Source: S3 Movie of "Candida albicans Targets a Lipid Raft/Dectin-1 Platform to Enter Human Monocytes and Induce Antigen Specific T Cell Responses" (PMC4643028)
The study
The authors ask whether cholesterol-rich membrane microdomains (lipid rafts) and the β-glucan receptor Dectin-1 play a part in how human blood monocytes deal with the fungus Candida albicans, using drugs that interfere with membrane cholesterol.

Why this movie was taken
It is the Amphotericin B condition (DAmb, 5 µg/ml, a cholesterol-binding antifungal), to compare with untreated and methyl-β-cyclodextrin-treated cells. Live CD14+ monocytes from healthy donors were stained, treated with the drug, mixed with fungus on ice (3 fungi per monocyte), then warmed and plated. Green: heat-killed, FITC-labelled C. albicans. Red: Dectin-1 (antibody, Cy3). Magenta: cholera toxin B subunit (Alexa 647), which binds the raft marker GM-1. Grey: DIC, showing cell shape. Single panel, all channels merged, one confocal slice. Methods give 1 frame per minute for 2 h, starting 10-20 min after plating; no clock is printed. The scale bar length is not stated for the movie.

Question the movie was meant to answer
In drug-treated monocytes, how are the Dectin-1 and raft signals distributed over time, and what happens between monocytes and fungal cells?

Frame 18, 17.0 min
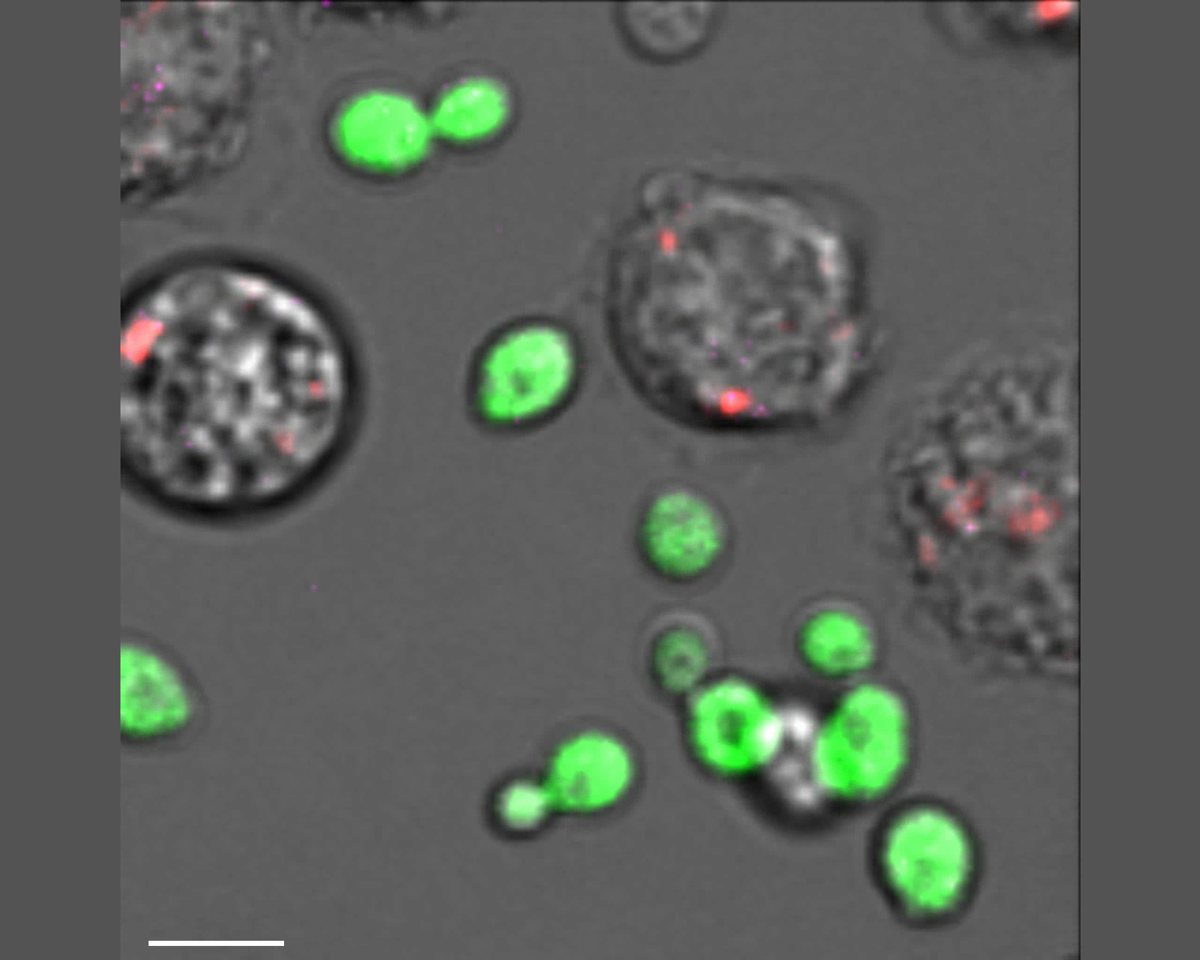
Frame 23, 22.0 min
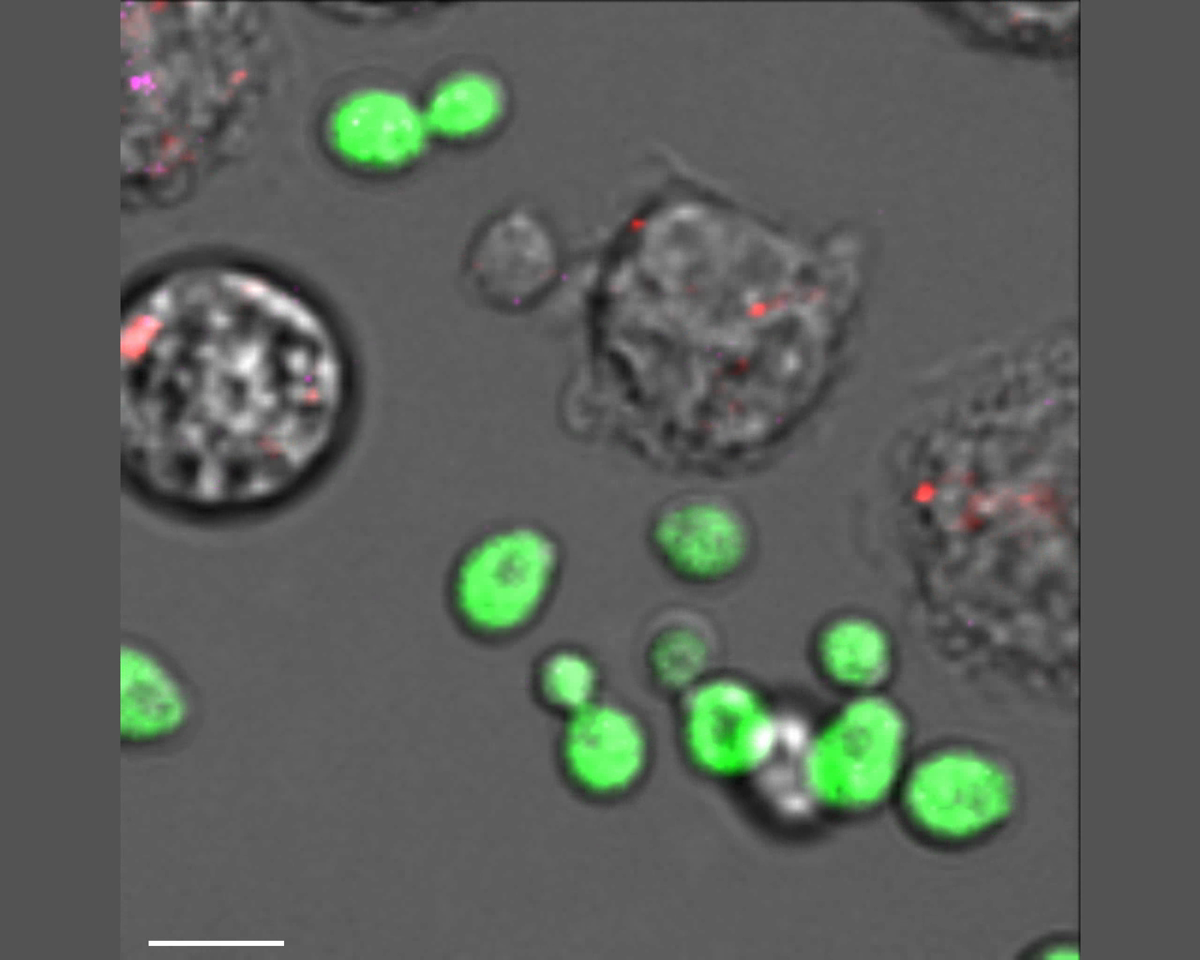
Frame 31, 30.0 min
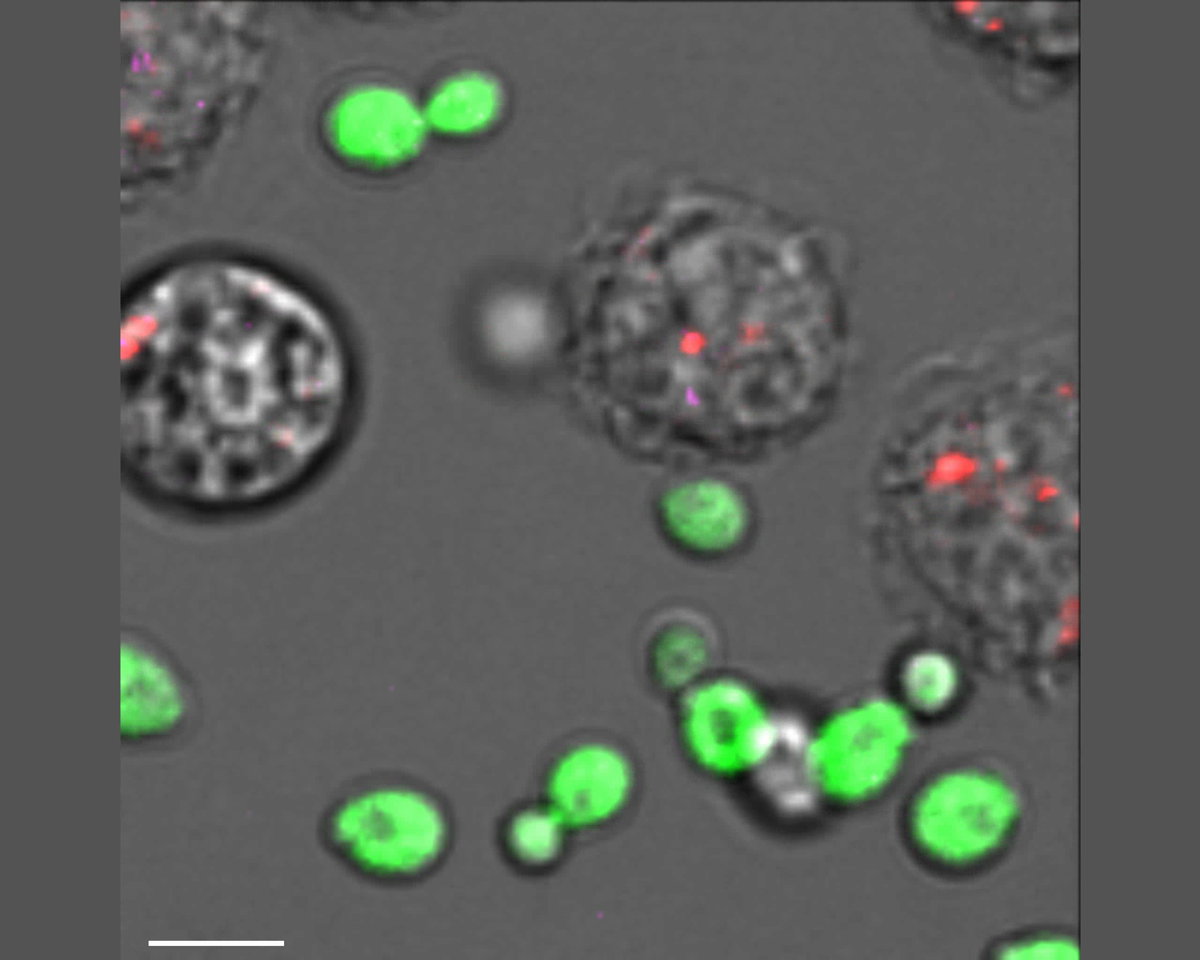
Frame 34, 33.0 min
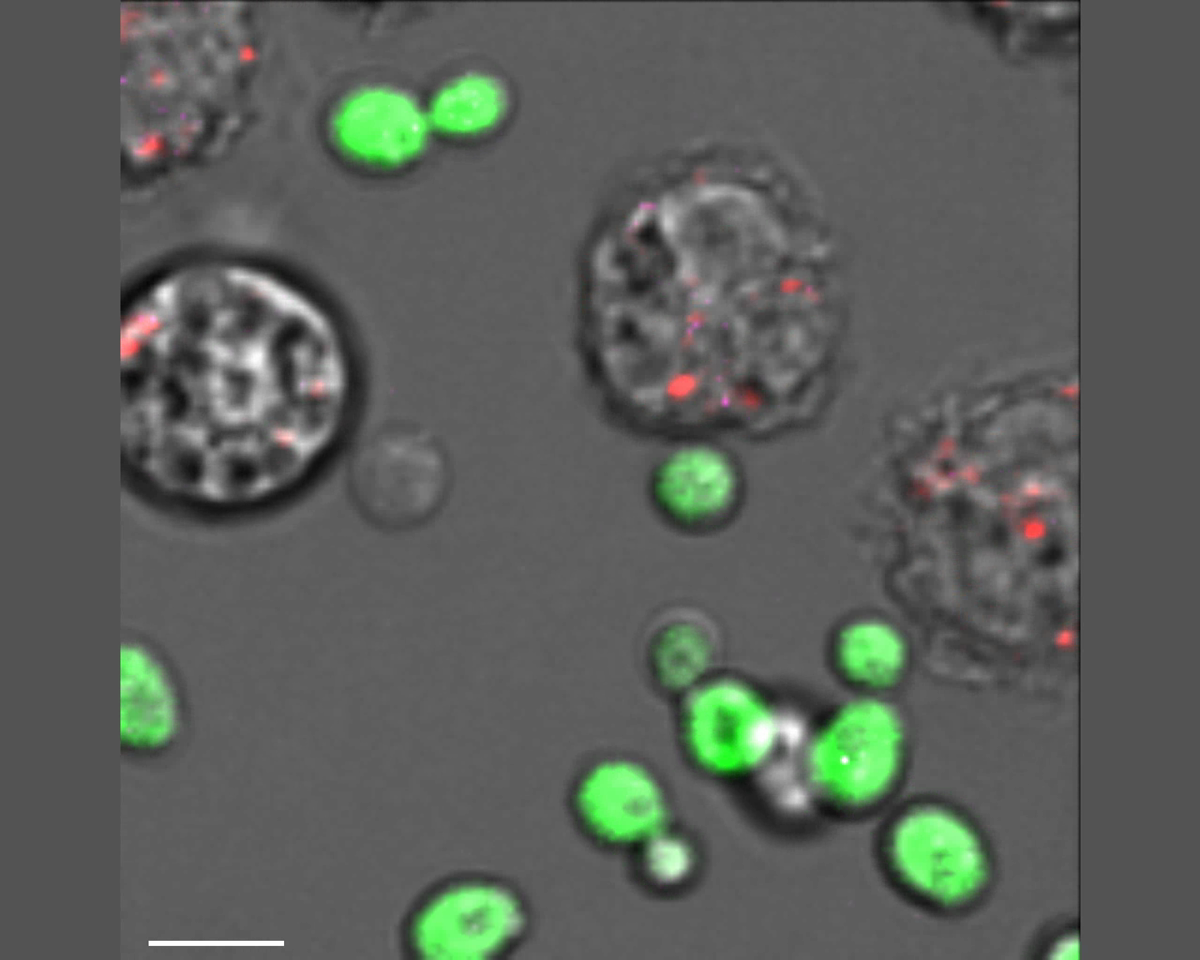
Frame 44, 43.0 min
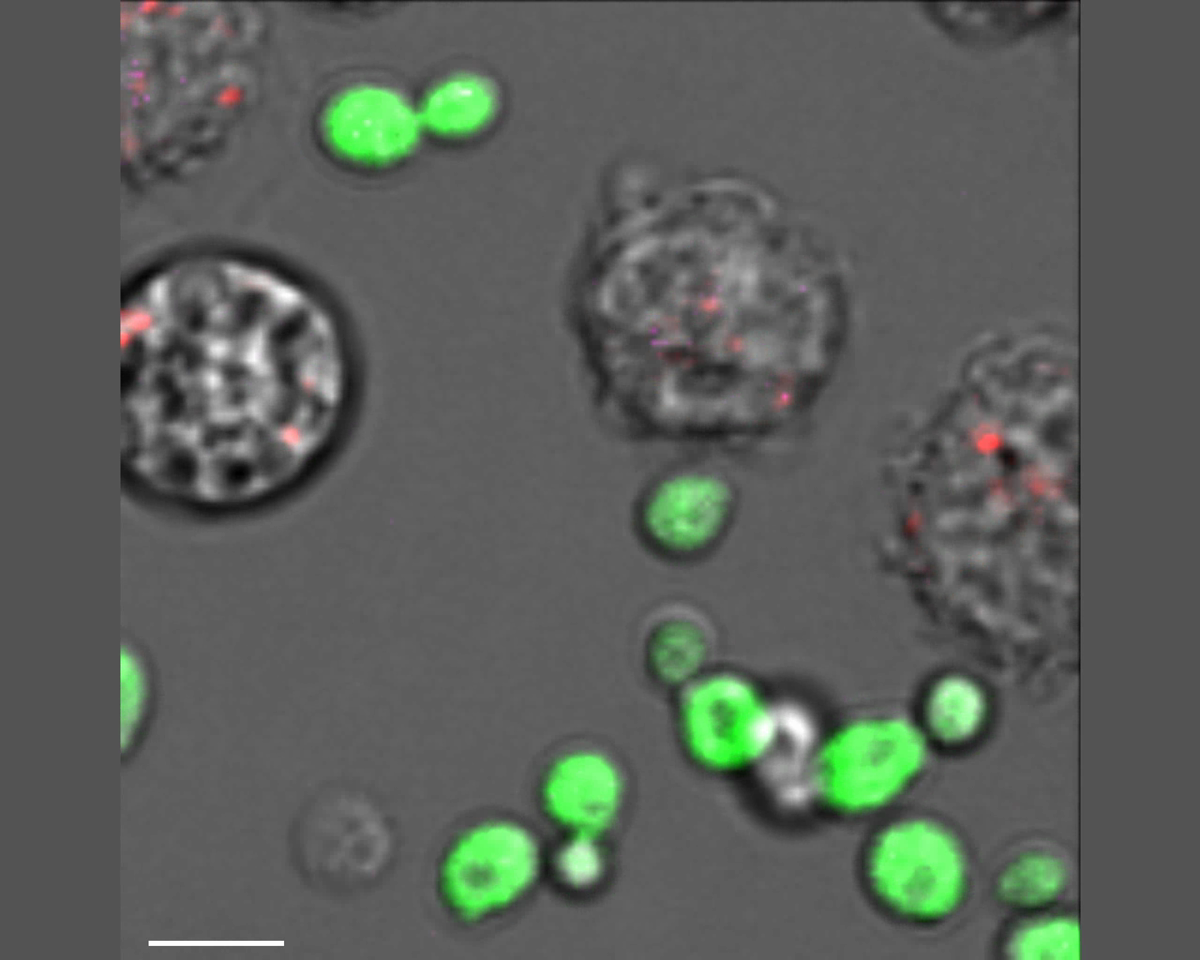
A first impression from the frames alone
Dectin-1 keeps to one side of the cell for tens of minutes, and that side moves round the cell while individual patches come and go. The notes treat the Dectin-1 patches as forming and scattering each minute. Across the whole movie there seems to be a slower order. The brightest signal is on the flank facing the ruffled neighbour at about 3-11 min, then at the margin facing the lower yeast at 13-20 and 33 min. From about 50 to 95 min it is mostly on the flank facing the round cell and the upper part of that flank, and later it is along the top or elsewhere. The long middle phase (50, 57, 64, 74, 77, 80, 84, 94 min) outlasts any one patch. A lasting internal axis, such as a recycling compartment near the centrosome or an antibody-driven cap, could keep resupplying one side, or the cell body could rotate slowly. The positions are seen; the axis is inference.

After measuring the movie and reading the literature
Fungal receptor label keeps to one cell side
In one drug-treated human white blood cell, antibody-tagged fungal receptor and a raft marker stayed on the same side for about 45 minutes, longer than single spots kept their places; the cause is untested and no other fully framed, moving cell without a swallowed fungus (0 of 2) did the same.

Limits first: this is one episode in one fully framed, moving, amphotericin-treated monocyte, and its cause cannot be tested from a single optical slice.

Within that limit the first reader was right. From frame 50 to 96 the centre of the Dectin-1 label lies in the left half of the cell in 47 of 47 frames (angular resultant 0.87), and cholera toxin does likewise (0.90). No shuffle of 500 gave so one-sided a 47-frame stretch. Thresholds and cell-centre choices do not matter much, and the cell is ruffling throughout, not frozen. Spot positions lose their memory within about ten minutes while the side lasts about 47, so the side does outlast the positions, although a single slice cannot tell dying patches from moving ones.

The wider claim, a side that travels round the cell from the start, is weaker. Early patches sit on several sides, and before frame 55 the direction is remembered for only about a minute. The drift from lower left near frame 49 to upper left near 69 and partly back is visible, but modest.

Fungi do not obviously hold the label there: no yeast touches the cell at frames 57-96, and at 57-72 the label points away from the nearest one. Against this, early patches do favour a touching yeast, and at 72-96 the label loosely faces a distant one. Opposition to ruffles was not significant, and rotation could not be measured.

Does it repeat? No. The untreated bystander seemed to, but that cell becomes immobile after about frame 60 (texture correlation 0.97) and its label is scattered while it is active. The cholesterol-extracted cell shows none. The untreated phagocytosing cell has a firm cap, after uptake. Neighbours cut by the frame edge were not counted.

Staining live cells with a bridged antibody pair plus pentavalent cholera toxin favours patching and uptake, and the label often lies inside the outline, in some frames beside what looks like the nucleus. Collection in an endosomal sector or the membrane over it is my leading inference, at about even odds; that equally stained cells do not show it counts against a purely antibody-driven cause.

The paper's Figs 3 and 4 and text do not report or plot this; they show one treated time point and call the receptor discretely distributed. This cell qualifies that description. Polarised flotillin in resting monocytes is already known. What is left is a single, well-measured example of a known kind.

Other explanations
1. Surface cap/uropod-like pole, about 0.15. FOR: known leukocyte caps opposite ruffles; mean protrusion 30 deg versus label 159 deg. AGAINST: frame-by-frame cosine -0.12, inside the null (-0.24 to 0.00); no stable uropod.
2. Chance or tilt in one slice, about 0.15: one slow episode in one cell, while others do not repeat it. A tilted cell or out-of-slice label on the other side is not excluded. AGAINST: 47/47 frames despite vigorous shape change.
3. Fungal position, about 0.1 for the long phase. FOR: cosine 0.51 in 17 touch frames vs 0.25; 0.55 at frames 72-96; and the label-nearest yeast cosine at frames 50-96 (0.50) is at the top of its circular-shift null (0.31-0.50). AGAINST: 0 touch frames at 57-96, gap about 1.1 R; at 57-72 label 133 deg, yeast -145 deg. The shift null is confounded by shared drift.
4. Rotation of a fixed patch, about 0.05: test had no power (0.27 adjacent vs 0.25 far).
5. Amphotericin effect, about 0.05 as cause: cannot be excluded, because no active untreated cell without uptake repeats it.
6. Segmentation, threshold or frozen-cell artefact: against.

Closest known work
Nearest, PMC2794375 (opened, passages): unstimulated human monocytes show polarised flotillin-1; GM1 joins flotillin at T-cell uropods after chemokine. Same: one-sided raft component in monocytes. Differs: fixed cells, flotillin, no Dectin-1 or amphotericin, no time course. Left as new: the Dectin-1 plus CTB time course in one treated cell.
PMC3131241 (opened, passages): T-cell flotillin caps opposite ruffles, GM1 in the tail; other cell, chemokine.
PMC2671458 (opened, passages): neutrophil flotillin/PSGL-1 caps; its reference list cites CD43 redistribution by antibody cross-linking.
PMC8402489 (opened, passages): CTB cross-links GM1 and enters early/recycling endosomes; review.
PMC2583056 (not opened, abstract): Dectin-1 accumulates at Candida uptake; contact-driven.
PMC4643028: source.

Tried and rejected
Withdrawn: S1 bystander as a repeat; the cell becomes immobile after about frame 60 and its active phase is scattered. Withdrawn: 'S2 absence is weak because dim'; S3 cut to that signal by threshold keeps R 0.88, though random loss of spots lowers it to 0.63. First segmentation returned nothing; S2 and S1 auto-tracking failed and were redone with hand-placed positions. DIC rotation test had no power; protrusion opposition not significant; nearest-yeast shift test confounded. Nucleus judged by eye. Searches for Dectin-1 capping/trafficking or amphotericin and capping gave no direct precedent.

